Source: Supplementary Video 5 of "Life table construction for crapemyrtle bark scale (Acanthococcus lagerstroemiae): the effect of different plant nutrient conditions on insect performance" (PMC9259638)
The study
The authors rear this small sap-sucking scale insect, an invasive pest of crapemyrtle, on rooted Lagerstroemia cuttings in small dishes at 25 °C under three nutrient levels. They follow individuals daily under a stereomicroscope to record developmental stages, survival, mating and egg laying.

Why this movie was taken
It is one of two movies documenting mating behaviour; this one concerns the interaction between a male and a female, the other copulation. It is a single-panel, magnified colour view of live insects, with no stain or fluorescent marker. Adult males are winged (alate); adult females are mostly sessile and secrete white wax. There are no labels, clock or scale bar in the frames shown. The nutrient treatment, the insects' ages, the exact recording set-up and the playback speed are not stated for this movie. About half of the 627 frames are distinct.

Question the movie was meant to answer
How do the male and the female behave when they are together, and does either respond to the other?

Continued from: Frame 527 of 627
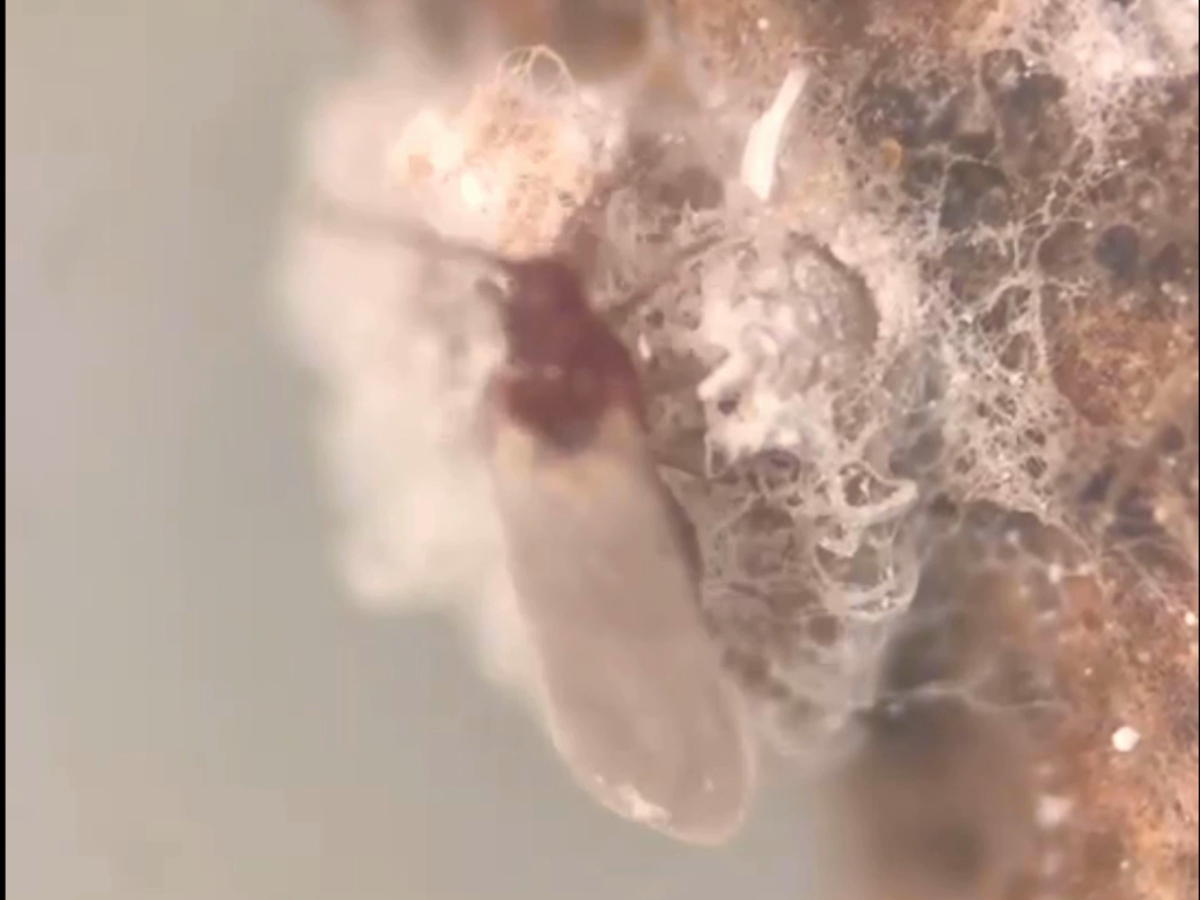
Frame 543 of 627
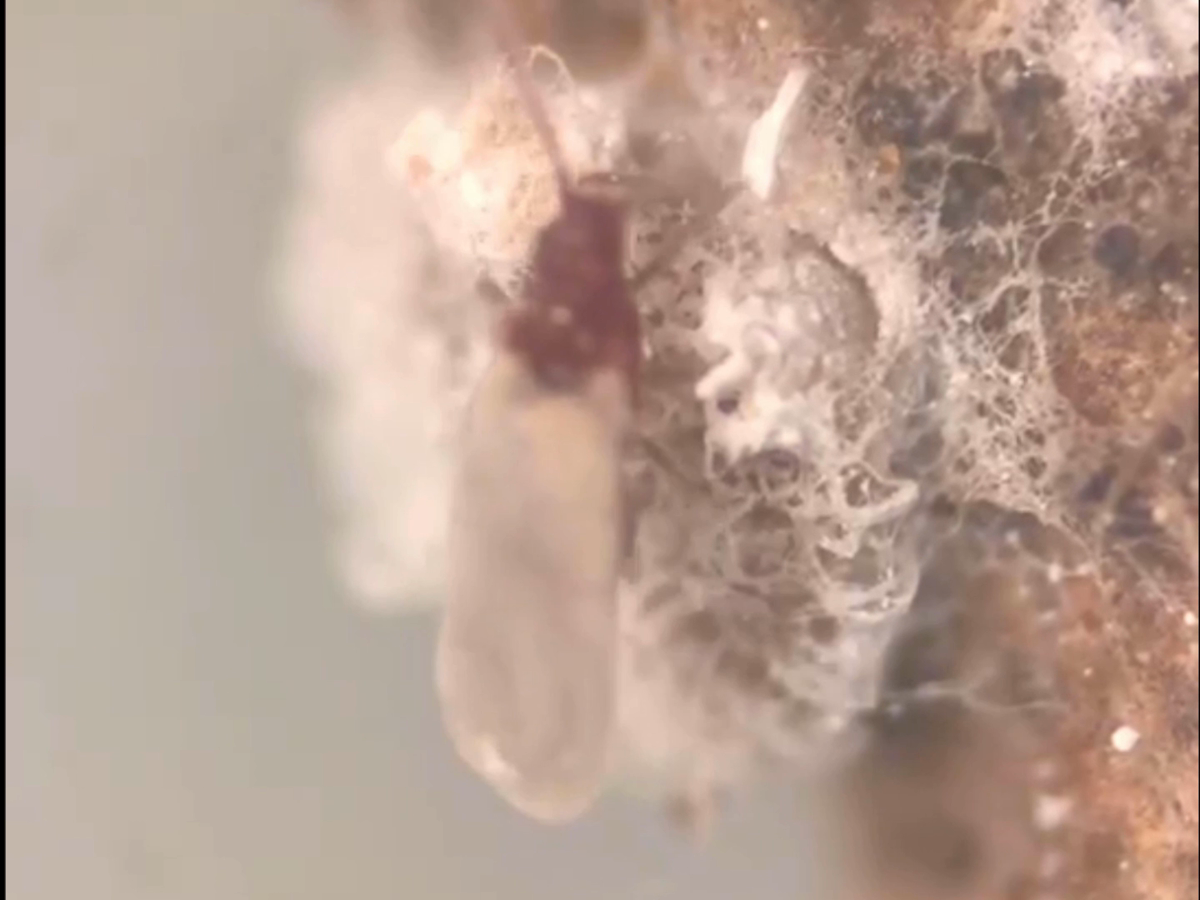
The male steps forward up the female's flank while swinging his rear outward again, away from the bark and her main mass. This reverses his last approach of abdomen to cover and brings his head back against the wax tuft. He moves in two bursts separated by a brief hold. A bark-side leg keeps its tip in nearly the same patch of felt while his body advances past it, so it probably serves as a brace for both the push and the turn.

His antenna sweeps from her outer wax up across the tuft, turning considerably more than his body does, so he is moving it actively. A second thin process at his head, facing the bark, may be the other antenna. This suits renewed sampling of her wax or scent, though contact is unresolved. The dark abdominal edge stays alongside his wings, without clear probing.

The female keeps her body end out, with the dense patch almost where it was, so his forward step neither drags it nor triggers a quick withdrawal. No genital contact is visible.

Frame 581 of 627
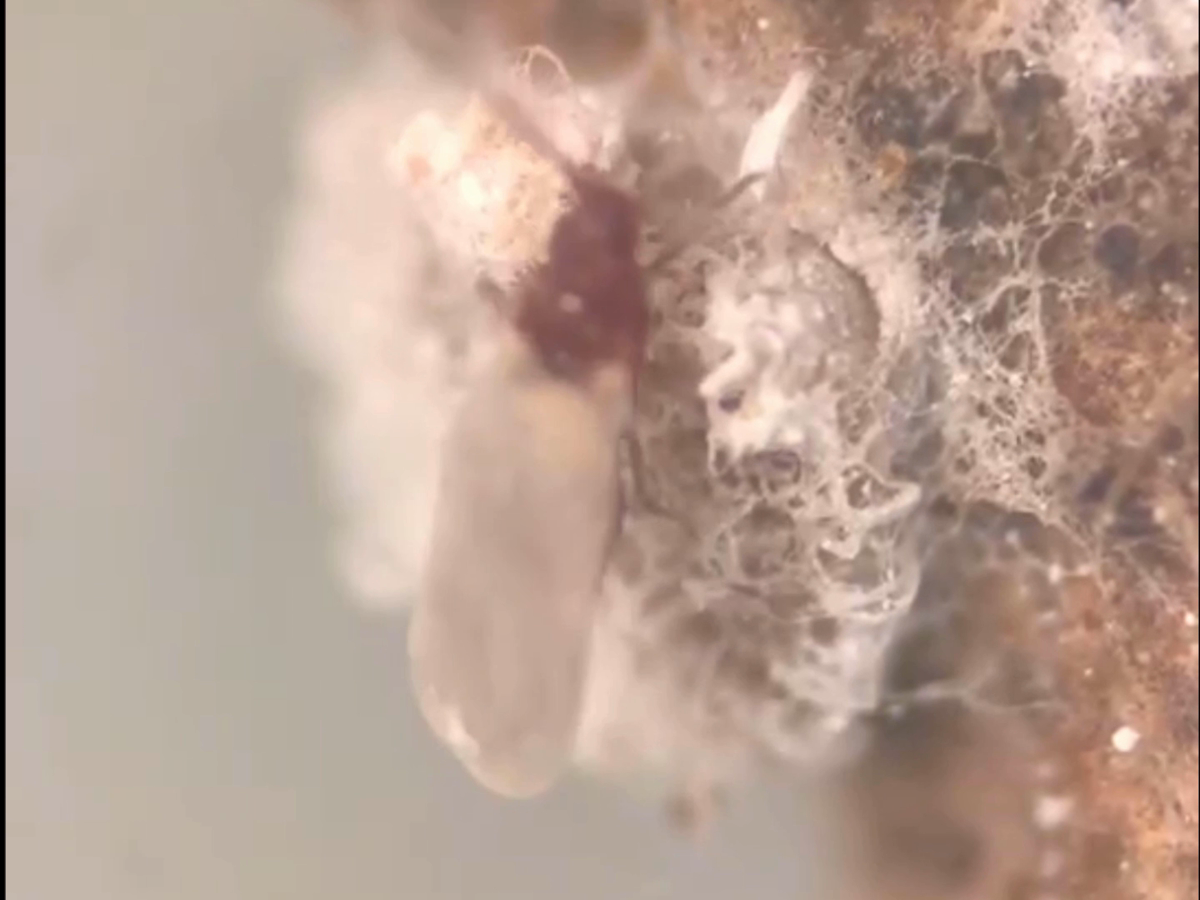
The male advances a little further along the female, still turning his rear away from her main mass. He holds near one spot at first, rocking slightly, then makes one quick turn late: his head steps past the tuft toward the bark while his wings swing outward, and they swing partly back afterward. A bark-side hind leg bends sharply with its tip in nearly the same patch of felt, so it probably still braces him.

While his body is almost still, his antenna sweeps outward across the tuft. It lifts during the turn and then lowers across the wax again, consistent with active sampling. A thin appendage, probably a foreleg but possibly the other antenna, first reaches the upper edge of the dense patch, is lost, then ends at the base of the stiff white wax rod, probably testing a new hold.

His dark abdominal edge shows along his wings for much of the interval, most clearly midway, without probing. The female begins to draw her body end back toward the bark, by a small amount, while he moves ahead of it. Genital contact is not visible.

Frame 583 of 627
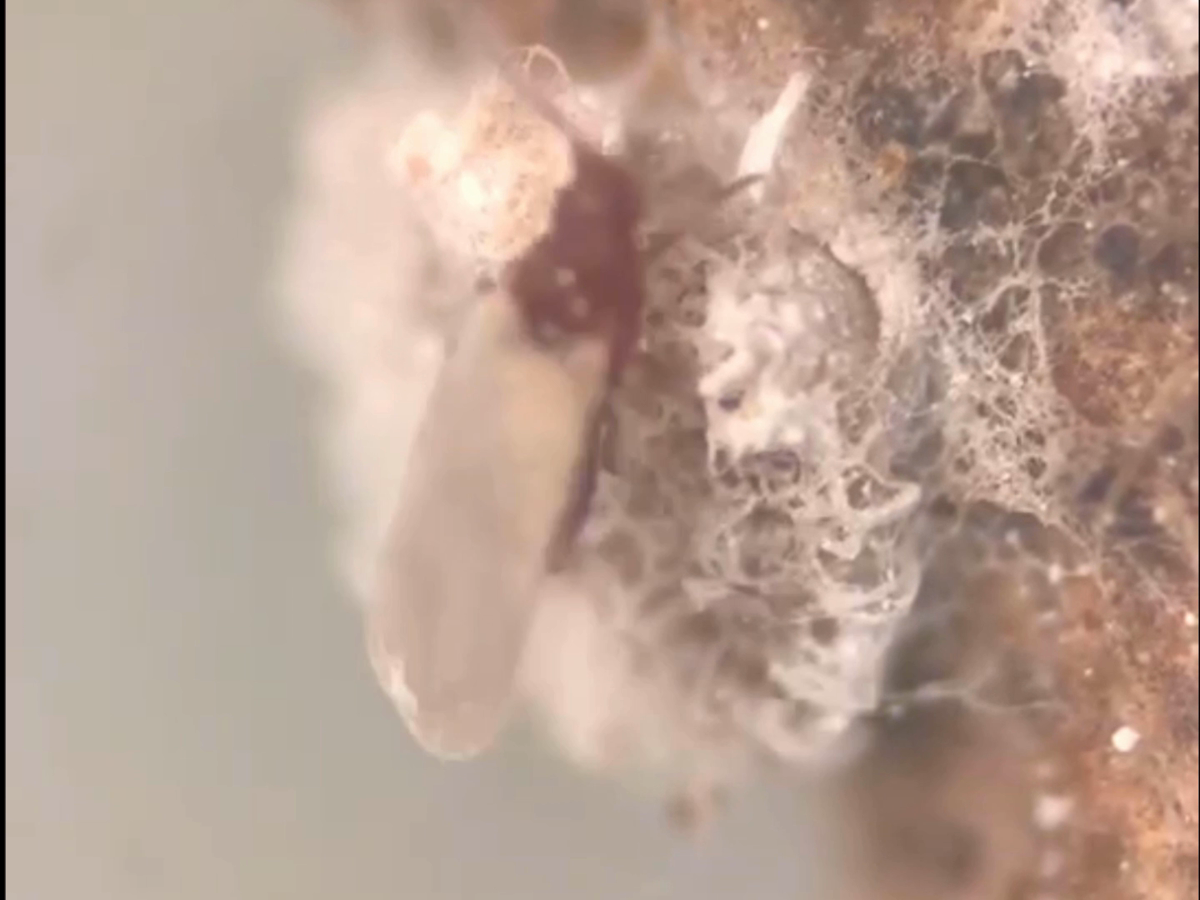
The male swings his rear outward again in one quick step, with his head still beside the tuft. His body probably rolls at the same time, because his bark-side flank comes into view and the dark, tapering abdomen emerges well beyond the wing edge, about as clearly as in his earlier rolls. The abdomen lies almost parallel to the wings and points along the female's felt rather than into it, so roll explains the exposure better than genital probing. A slight sideways bend, or wings slipping off it, remains possible.

His bark-side hind leg, whose tip reached into the open felt, is now folded close beside the abdomen, so that brace has probably been released for the step. The thin appendage still ends at the base of the wax rod and may be his remaining hold, while an antenna lies across the upper tuft.

The female's extended body end and exposed felt do not jump with his turn, so his step does not pull on her, and any movement of hers is slower than one step. No genital contact is resolved.

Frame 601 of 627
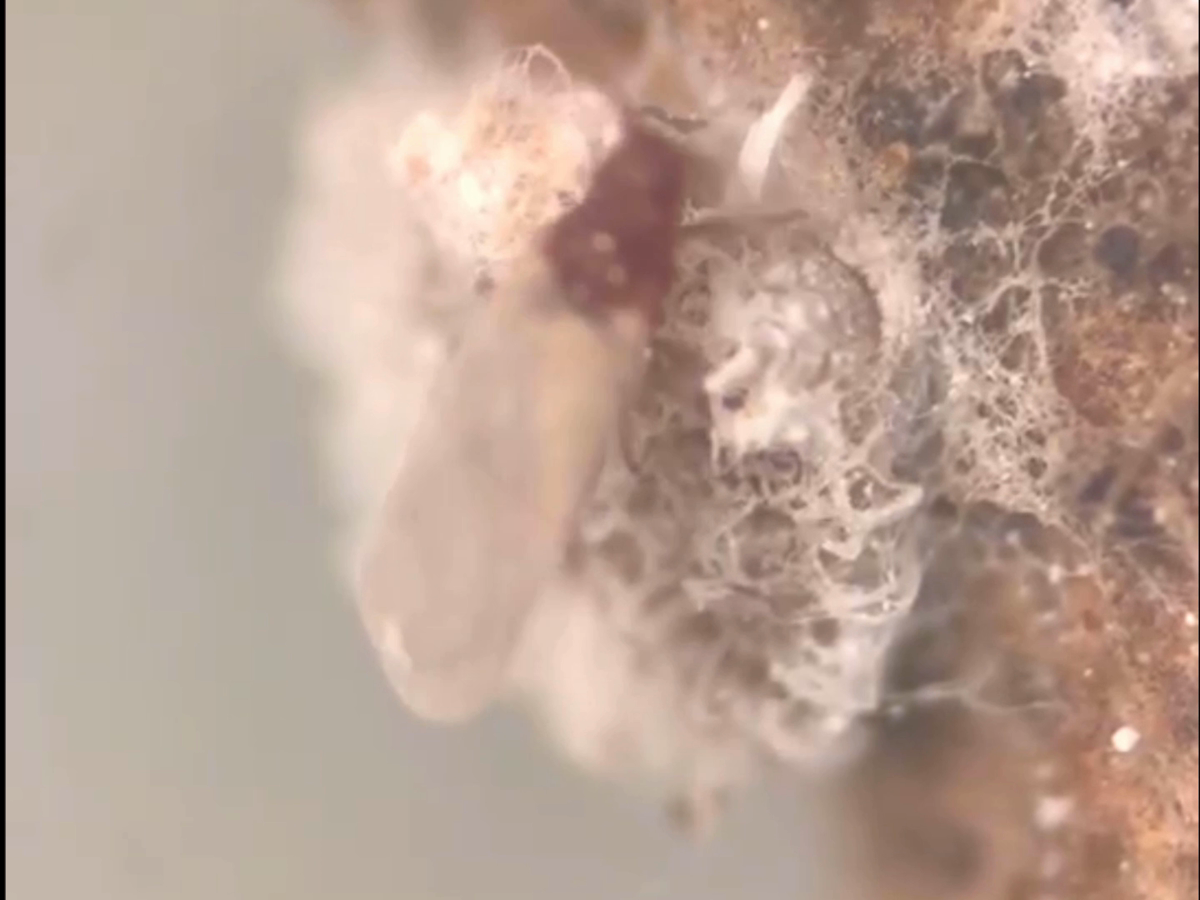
The male frees a foreleg, takes a new hold nearer the female's dense patch and pulls himself toward it. His thorax barely moves while the leg leaves the base of the wax rod, then reappears stretched along the patch's upper edge. In the late, quick step that follows, his thorax advances toward the bark while the leg tip stays nearly in place and the exposed span shortens, as expected of a leg pulling on an anchor. The bark-side hind leg has already unfolded into the felt, probably as a second brace.

A curved, beaded process also appears at his head, facing the bark. Its segmented look makes it probably the second antenna, which supports reading the lower appendage as a foreleg. Extending it over new wax suits sampling.

His rear swings outward with the step and his abdomen disappears beneath the wings, so the exposure was more likely a temporary roll than sustained genital probing. The female's body end slips back a little further toward the bark, the direction of a slow withdrawal, although his pull on its edge could add to it. Genital contact is not visible.

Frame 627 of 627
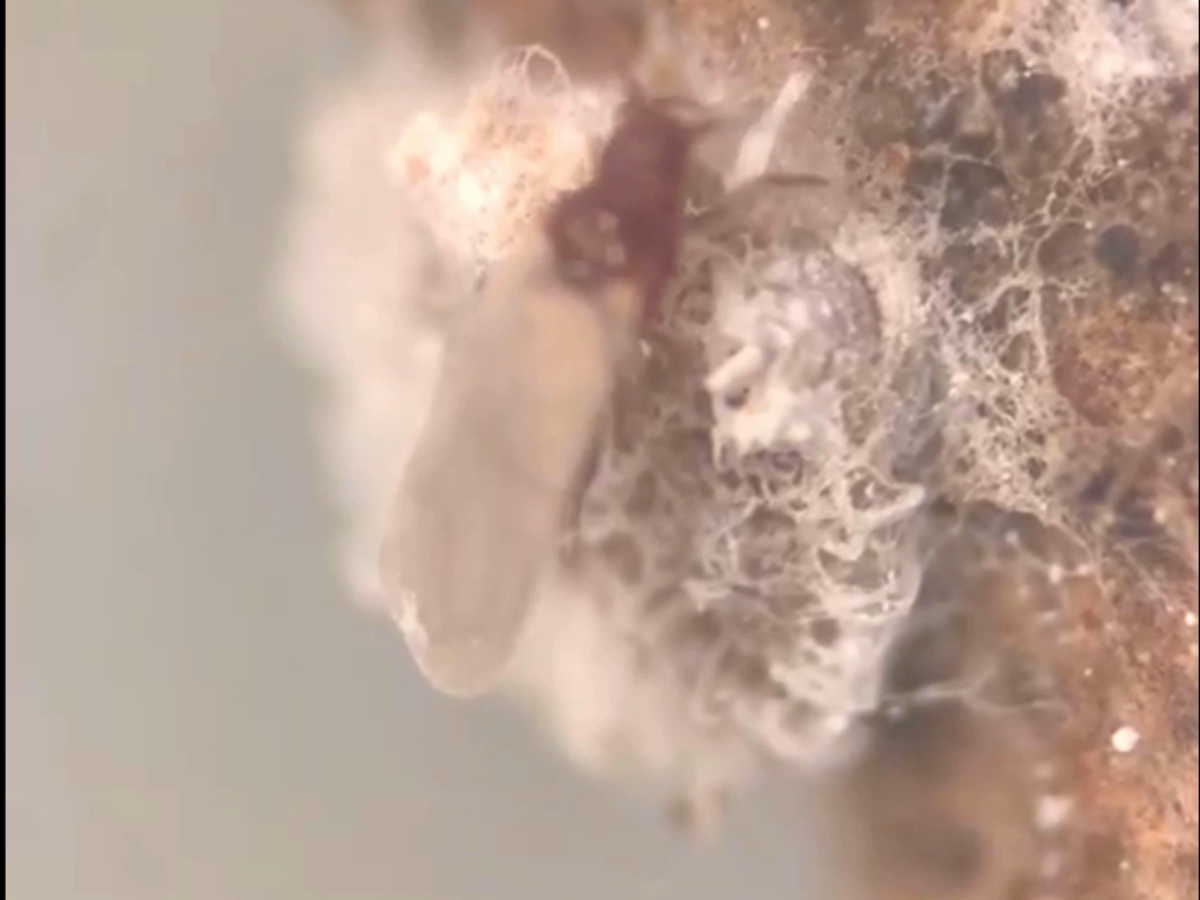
The male resets his foreleg on the female's wax and swings his rear back toward the bark. The leg lifts off the upper edge of her dense patch, reaches briefly toward the bark, then settles as a curve beside the base of the wax rod and stays there, so the previous hold was only temporary. His thorax rocks a little, while his wings swing mostly in the first half and slip back slightly at the end.

Midway, his wings look narrower and his dark abdomen shows along their bark-side edge beside a bent hind leg, then is partly covered again. That fits another body roll; the abdomen does not bend into her cover. The beaded antenna fades early, hidden or withdrawn.

The female draws her body end back slightly more, but keeps most of her earlier extension. The movie thus ends with an active male, probably searching by touch and scent while struggling for grip, and a female who slowly pushed her abdomen, as it seems, out of her wax beside him, held it there and began to withdraw it without his genitalia reaching it. Copulation is never resolved.

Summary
A sessile female sits under matted wax while a mobile male works over her cover, and both animals move. In scale insects generally, males find females by pheromone, then use contact to position a genital sheath. Until about frame 113 only the male is clearly active: he shifts, pivots, backs and reverses beside a wax tuft while her felt stays in place. From about frame 121 the dense white patch beside him slides slowly outward from the bark, fastest between 151 and 221, nearly stopping by 361 and furthest out near 481. It travels roughly two-thirds of his thorax width, and a glistening, folded dome comes into view behind it, probably her abdomen pushing out of the wax. Meanwhile he swings his rear outward (317), toward her (353–407), outward (457) and back (527), with legs in temporary holds and an antenna sweeping. His abdomen shows at the wing edge at 483, 561, 583 and 613, probably through body roll. From 543 he advances past the tuft, and she draws back a little, by about a sixth of her advance at 627. Real durations are unknown.

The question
The movie shows that both sexes act. The male stays on the female's cover, turning, backing and stepping, with antennal sweeps that suit close-range searching (151, 407, 543, 581); poor grip probably explains some of the shuffling. The female slowly extends and exposes part of her body, holds it out, then partly withdraws. Her movement is smooth, runs through his pauses and reversals, and does not follow his individual steps, so dragging by his legs is unlikely to be the main cause. In a mealybug, a willing female raises her abdomen after the male drums her with his antennae (PMC6780847), and females of another felt scale can lift theirs (PMC6349806). Her extension here therefore probably is her reaction to his stimulation. It begins after he has been walking on her for some time, but there is no stretch without a male to prove the cause. No genital probing or copulation is confirmed. In the companion copulation movie the male curls his abdomen against the female; here it stays nearly straight, even when exposed.

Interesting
The female's slow extension is out of step with the male: while she is fully extended (about 361–481) he pivots beside her, and she withdraws as he moves past (543–627). She may be inviting him and he may be missing the cue, or she may be shifting him off. I am confident of the movement and unsure of its meaning. Filming her before, during and after a male's visit, or touching her with a fine hair, would test it.

A dark pit beside a stubby white projection opens at the leading edge of her advancing body (301, 461, 627). It could be her anal or genital region, or a gap in rearranged wax. Confidence is low. Removing the wax and imaging the same spot would show what lies there.

Males of this species carry two long white filaments at the tip of the abdomen (PMC5198226), and the copulating male in the companion movie has them, yet only bright flecks show at this male's wing tips (317, 527, 627). They may be broken, not yet grown or hidden by the wings. Comparing males of known age and mating history would show whether filament loss matters for grip or mating.

